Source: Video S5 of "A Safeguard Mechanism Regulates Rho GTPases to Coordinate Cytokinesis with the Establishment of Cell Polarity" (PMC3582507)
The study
The authors examine Gps1 (gene YPL158C), a previously uncharacterized protein found at the bud neck, the site of cell division between mother and daughter in budding yeast (Saccharomyces cerevisiae). They delete the gene and ask how division and the choice of the next growth site are affected. Cdc42 is a Rho GTPase that helps set up the site from which a new bud grows; in haploid cells this is normally next to the old division site.

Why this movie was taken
It shows Cdc42 in a living cell lacking GPS1 (gps1Δ), for comparison with a matching wild-type movie (Video S4). Three panels show the same field: left, phase contrast; middle, Myo1-3Cherry (myosin II), marking the contractile actomyosin ring at the bud neck; right, GFP-Cdc42. Both fluorescence channels are shown in grey. There are 23 frames; no clock or scale bar is printed, and the frame interval is not stated for the movie.

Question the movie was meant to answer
Where is Cdc42 during and after contraction of the actomyosin ring in a cell without Gps1, and what do mother and daughter look like over that time?

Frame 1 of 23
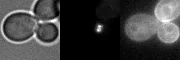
A budding yeast mother, the larger cell, is still joined to her smaller daughter at the bud neck, and a third cell presses against the pair. At the neck, Myo1 and actin form a ring that constricts while new wall is laid down as a septum; the daughter later digests part of this wall to separate. Cdc42 is tethered to membranes by a lipid tail and, when GTP-bound, directs actin and secretion to one site. In wild-type haploids, landmark proteins and the Rsr1 GTPase normally steer the next site beside the old neck, not into it. The experiment asks whether Cdc42 still behaves this way without Gps1.

This pair is late in the cycle, before or early in ring contraction: Myo1 sits at the neck as two closely spaced spots, the expected edge-on view of a ring that has not closed to a point. GFP-Cdc42 shows no distinct patch at the neck. It outlines the daughter's plasma membrane and internal membranes, but is dimmer and more diffuse in the mother, perhaps because of focal plane or unequal protein content. The bright line where the daughter meets the neighbour is probably two labelled membranes lying together, so I would not call it polarization.

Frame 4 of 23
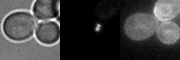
The actomyosin ring loses myosin but has not measurably narrowed. The two Myo1 spots at the neck shrink and together dim by about a third, yet they stay as far apart as at the start, so the ring is still open and constriction is at most beginning. Myosin II normally leaves the ring as it closes, so the loss could be the first step of contraction, although bleaching or a small focus change would contribute. Mother and daughter remain joined, with no sign of separation.

Cdc42 still forms no patch at the neck in either cell. That fits this stage: in other yeast work, Cdc42 activity falls in late mitosis, and low activity helps the septum form. The daughter's membrane outline softens and her interior looks more diffuse, while the neighbour keeps a crisp rim, which suggests the daughter is drifting out of focus rather than releasing Cdc42 from her membrane. Her outline in phase contrast also widens by about a tenth, probably for the same reason. The bright line at the daughter–neighbour contact has faded, which fits overlapping membranes better than a stable polarity site.

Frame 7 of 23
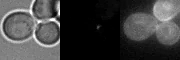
The actomyosin ring finishes closing. Myo1 is still a pair of spots at first, then a smaller, closer pair, and now one faint dot at the neck. A signal that collapses inward as it fades points to constriction with myosin leaving the ring, more than to bleaching alone. Membrane ingression is probably nearly complete, though neither channel shows the membrane seal or the septum directly. Mother and daughter stay pressed together, as expected while septum wall still joins them.

As Myo1 disappears, GFP-Cdc42 becomes slightly brighter at the neck, where the daughter meets the mother. This may be the first Cdc42 recruited to the division site, perhaps with vesicles delivering septum material, but it is weak and clear only now. Two new membranes lying face to face would also brighten the spot, and the signal cannot be assigned to one cell.

The bright contact line I described as fading has returned, mainly along the neighbour's rim, so its earlier dimming is weak evidence for overlapping membranes.

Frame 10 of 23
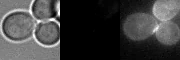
With the ring gone, Cdc42 now concentrates at the division site itself. Myo1 is lost from the neck first. GFP-Cdc42 there is still only a weak haze just afterwards, then sharpens into a band that keeps brightening while mother and daughter stay pressed together, reaching nearly three times the mother's general level. That order suggests accumulation follows ring disassembly. The band is far brighter than either cell's rim, so two apposed membranes alone no longer explain it, and the faint neck signal I noted earlier was probably its beginning.

The band first seems to follow the mother's side of the interface, then runs across the division plane, but the two membranes lie too close to assign it to one cell. Vesicles delivering septum material may bring Cdc42 in, or local activation may retain it through positive feedback. Arrival at the neck is not itself the mutant defect. In the wild-type movie (Video S4) Cdc42 also gathers at the division site after Myo1 is lost, to a similar brightness, and reviews describe Cdc42 accumulating at the neck at cytokinesis [PMC4951512]. Here it builds in about three frames rather than about five, which would mean earlier recruitment only if the two movies share a frame interval. GFP-Cdc42 reports total protein, not its GTP-bound form.

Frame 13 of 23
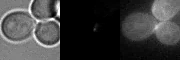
The division site now appears to be turning into a new growth site. Cdc42's band stays in the division plane at nearly constant strength once general bleaching is allowed for, close to where the ring closed. Myo1, barely detectable at first, then reappears there as one clear dot and a fainter companion, about as far apart as the spots of the original open ring and slightly to the mother's side of the Cdc42 patch.

In other yeast work, active Cdc42 recruits septins that are shaped into a new ring [PMC7328677], and Myo1 joins that ring before or as the bud emerges. The pair of dots is therefore probably a new ring seen edge-on. The wild-type movie supports this: Myo1 returns there after a similar number of frames, beside the Cdc42 patch, and later marks the base of a growing bud. The difference is position. In that wild-type cell Cdc42 slides roughly 15° around the mother's edge, away from the division plane, by the time Myo1 returns; here it stays within a few degrees of the old ring.

This supports the idea that gps1Δ cells re-polarize inside the old neck, as expected if Gps1 normally restrains Cdc42 signalling at the division site [PMC7328677]. The Myo1 ring is probably the mother's, since mothers usually start the next cycle first, but the Cdc42 patch could belong to either cell or both. Neither cell has a visible bud, and the two have not separated.

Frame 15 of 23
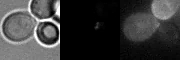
The daughter lyses. Between one frame and the next her GFP-Cdc42 falls to the level of the surrounding glow, and her phase-contrast interior changes abruptly to a dark rim around a pale centre within an outline about a tenth narrower. Mother and neighbour keep their signal, so bleaching or focus cannot explain it; her membrane has probably become permeable and she has lost turgor. In another gps1Δ cell (Video S3) the same phase change and loss of GFP-Rho1 coincide with propidium iodide entering the daughter while the mother excludes it.

Just before this, Cdc42 is a compact patch along the daughter's edge at the division site. Roughly two-thirds of its excess signal disappears with her, leaving a faint cap on the mother's tip, so both cells probably carried Cdc42 there, the daughter the larger share. The Myo1 spots survive with their spacing intact, suggesting that the myosin ring belongs to the mother.

The breach itself is not visible. Gps1 is reported to sustain Rho1-dependent polarization and to inhibit Cdc42 signalling at the cytokinesis site [PMC7328677]. The daughter's wall could therefore have been too weakly built because Rho1 was lost, or loosened by Cdc42-directed secretion or by the septum-digesting enzymes that daughters normally secrete. This movie does not choose between these.

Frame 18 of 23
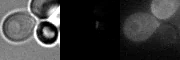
The lysed daughter does not recover, while the mother stays intact. The daughter's GFP-Cdc42 remains near background as her phase-dark periphery thickens and her pale centre shrinks and becomes irregular. Her remains are probably collapsing, perhaps around a failing vacuole. So much dense material means she kept much of her contents, which fits permeabilization with partial leakage better than bursting; the propidium-iodide-positive daughter in Video S3 also stays phase-dense.

The mother keeps her size and GFP-Cdc42, and a vacuole-like compartment excluding Cdc42 becomes clear. She has therefore sealed her side of the neck, since an open channel should have drained her too. Her Myo1 persists as two nearly merged spots, still almost as wide as when the ring returned, supporting the mother as its owner. A weak Cdc42 tip remains just ahead of Myo1 where she narrows toward the dead daughter and the neighbour, fading a little by the end. This could be a bud-site ring with Cdc42 ahead of it, though channel misalignment could produce that offset. The site now lies slightly toward the neighbour's side of the old division plane; pivoting of the pair could do this, so the frames no longer show whether it is strictly inside the old neck. No bud is evident.

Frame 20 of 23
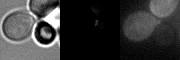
The surviving mother is probably starting a new bud at the division site. Her GFP-Cdc42 tip, only a slight point before, ends this interval as a small knob set off from her body by a faint notch, wedged between the neighbour and the dead daughter. Myo1 persists as a slightly tilted bar at the knob's base, where a bud-neck ring should sit. Polarized Cdc42 would drive secretion ahead of that ring. The wild-type movie shows the same arrangement, a Cdc42 knob with Myo1 across its base, after a similar number of frames since ring closure, so the mother's cycle seems not to be delayed. The knob is tiny and unresolved in phase contrast, so a membrane remnant could still mimic it. It sits at the neighbour-facing edge of the corpse, which has shifted against the mother, so whether the bud comes from inside the old neck or just beside it is not clear.

The daughter remains a dark, shrunken corpse with only haze in the GFP channel, still pressed against her mother. The mother keeps her size and Cdc42, confirming that she is sealed. Her vacuole-like compartment abruptly becomes indistinct in both phase and GFP; a focus change or vacuole remodelling could explain this, and the frames do not separate them.

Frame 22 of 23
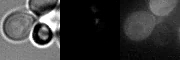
The mother's new bud probably keeps growing. Her compact Cdc42 knob spreads into a broader, fainter lobe between the neighbour and the dead daughter, reaching about a third farther beyond Myo1 than the first knob did. A tip cap thinning as membrane expands would give this change, and the wild-type bud also dims as it enlarges. Myo1 stays where lobe meets mother, as a bud-neck ring should, but its two ends draw together into a compact spot. The wild-type bud keeps its two Myo1 spots apart, so this narrowing is not a sign of budding; the ring may be turning, leaving focus or assembling poorly. Phase contrast still resolves no bud within the bright halo there.

The dead daughter shows no recovery: she stays dense and without Cdc42 signal, and dark material now divides her pale centre. Over the same frames she shifts away from the neighbour and along the mother. A growing bud could push her, but so could crowding cells, as another labelled cell is coming into view beyond her. The mother keeps her Cdc42, and her vacuole-like compartment is visible again by GFP exclusion, so its earlier disappearance was probably a focus change rather than vacuole remodelling.

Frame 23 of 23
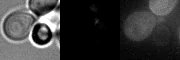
The mother's bud continues to enlarge as the movie ends. The GFP-Cdc42 lobe beyond her tip is now a rounded body about as bright as the mother, set off by a dimmer notch and reaching slightly farther from Myo1, which remains a compact spot where lobe meets mother. Its steady extension since the first knob, with myosin held at its base, matches the young bud in the wild-type movie and makes budding likely, though phase contrast still shows no outline. The corpse hardly moves in this interval, so the bud need not be what shifted it before.

The daughter stays dense and shrunken; a faint GFP outline could be Cdc42 left on membrane remnants or autofluorescence.

Across the movie, Cdc42 gathered in the division plane after ring closure and was still there when the daughter lysed, and the mother survived to start a bud next to the corpse. Wild-type Cdc42 also visits the neck, but slides aside before the bud forms while both cells live. Failure to leave or be silenced in the old neck is thus the better candidate defect, but linking it to lysis requires more cells.

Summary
In budding yeast, a Myo1 ring closes the bud neck while septum wall is laid down, and Cdc42 later marks where the next bud grows. The movie gives no frame interval, so times are frame numbers. In this gps1Δ pair, Myo1 starts as two spots, an open ring seen edge-on (frame 1), dims without narrowing at first (frame 4), and collapses to one faint dot by frame 7, when neck Cdc42 first rises slightly. After Myo1 disappears, Cdc42 builds a band in the division plane (by frame 10) that persists there as Myo1 returns as a new pair of spots (frames 12–13). Between frames 14 and 15 the daughter abruptly loses her GFP-Cdc42 and changes in phase contrast, because she probably lyses. She becomes dense and shrunken and does not recover. The mother keeps her size and Cdc42, so her side of the neck must be sealed. From frame 20 she carries a Cdc42 knob just beyond Myo1, which extends to a rounded lobe by frame 23, probably a new bud beside the dead daughter.

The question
During contraction Cdc42 forms no clear patch at the neck (frames 1–4), with only slight enrichment as the ring finishes closing (frame 7). Afterwards it concentrates in the division plane and stays within a few degrees of it (frames 9–14). The wild-type movie (S4) shows that arrival at the neck is normal: Cdc42 gathers there too, but slides around the mother's edge by the time Myo1 returns, and she buds beside a living daughter. Here the daughter is dead from frame 15, while the mother keeps a weaker site that drifts toward the neighbour and probably buds. The movie does not show whether that bud lies inside the old neck or just beside it. Apposed membranes hide how the early band was shared, though its loss with the daughter suggests she held much of it. Total GFP-Cdc42 does not report activity, and one pair per genotype cannot show that losing Gps1 caused either outcome.

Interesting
Only the daughter dies, while Cdc42 is concentrated at her neck. Gps1 is reported to sustain Rho1 polarization and restrain Cdc42 signalling at the division site [PMC7328677], so too little wall synthesis or misplaced secretion could each weaken her wall. Low to moderate confidence; the daughter in another gps1Δ movie (S3) also dies, but the one in S2 does not within its 20 frames. Count lyses in gps1Δ with and without chitinase (CTS1), RSR1, active Rho1 or osmotic support.

Myo1 returns as two spots as wide as the old ring, outlasts the daughter and sits at the base of the mother's lobe, so a new bud-site ring probably assembled at the old division site in the mother. Moderate to high confidence, since the wild-type ring follows the same course. The late narrowing of this ring is not seen in wild type and is unexplained. Image septins and a GTP-Cdc42 reporter with a bud-scar stain in z-stacks, to place the bud relative to the old neck.

The daughter loses even membrane GFP-Cdc42 yet stays dense. In S3 the same change comes with propidium iodide entry and loss of GFP-Rho1, so her membrane is probably permeable here too. Both GTPases are lipid-anchored, so rupture alone may not explain the loss; acid medium entering could also quench GFP. Use a pH-resistant Cdc42 tag and a cytosolic marker.

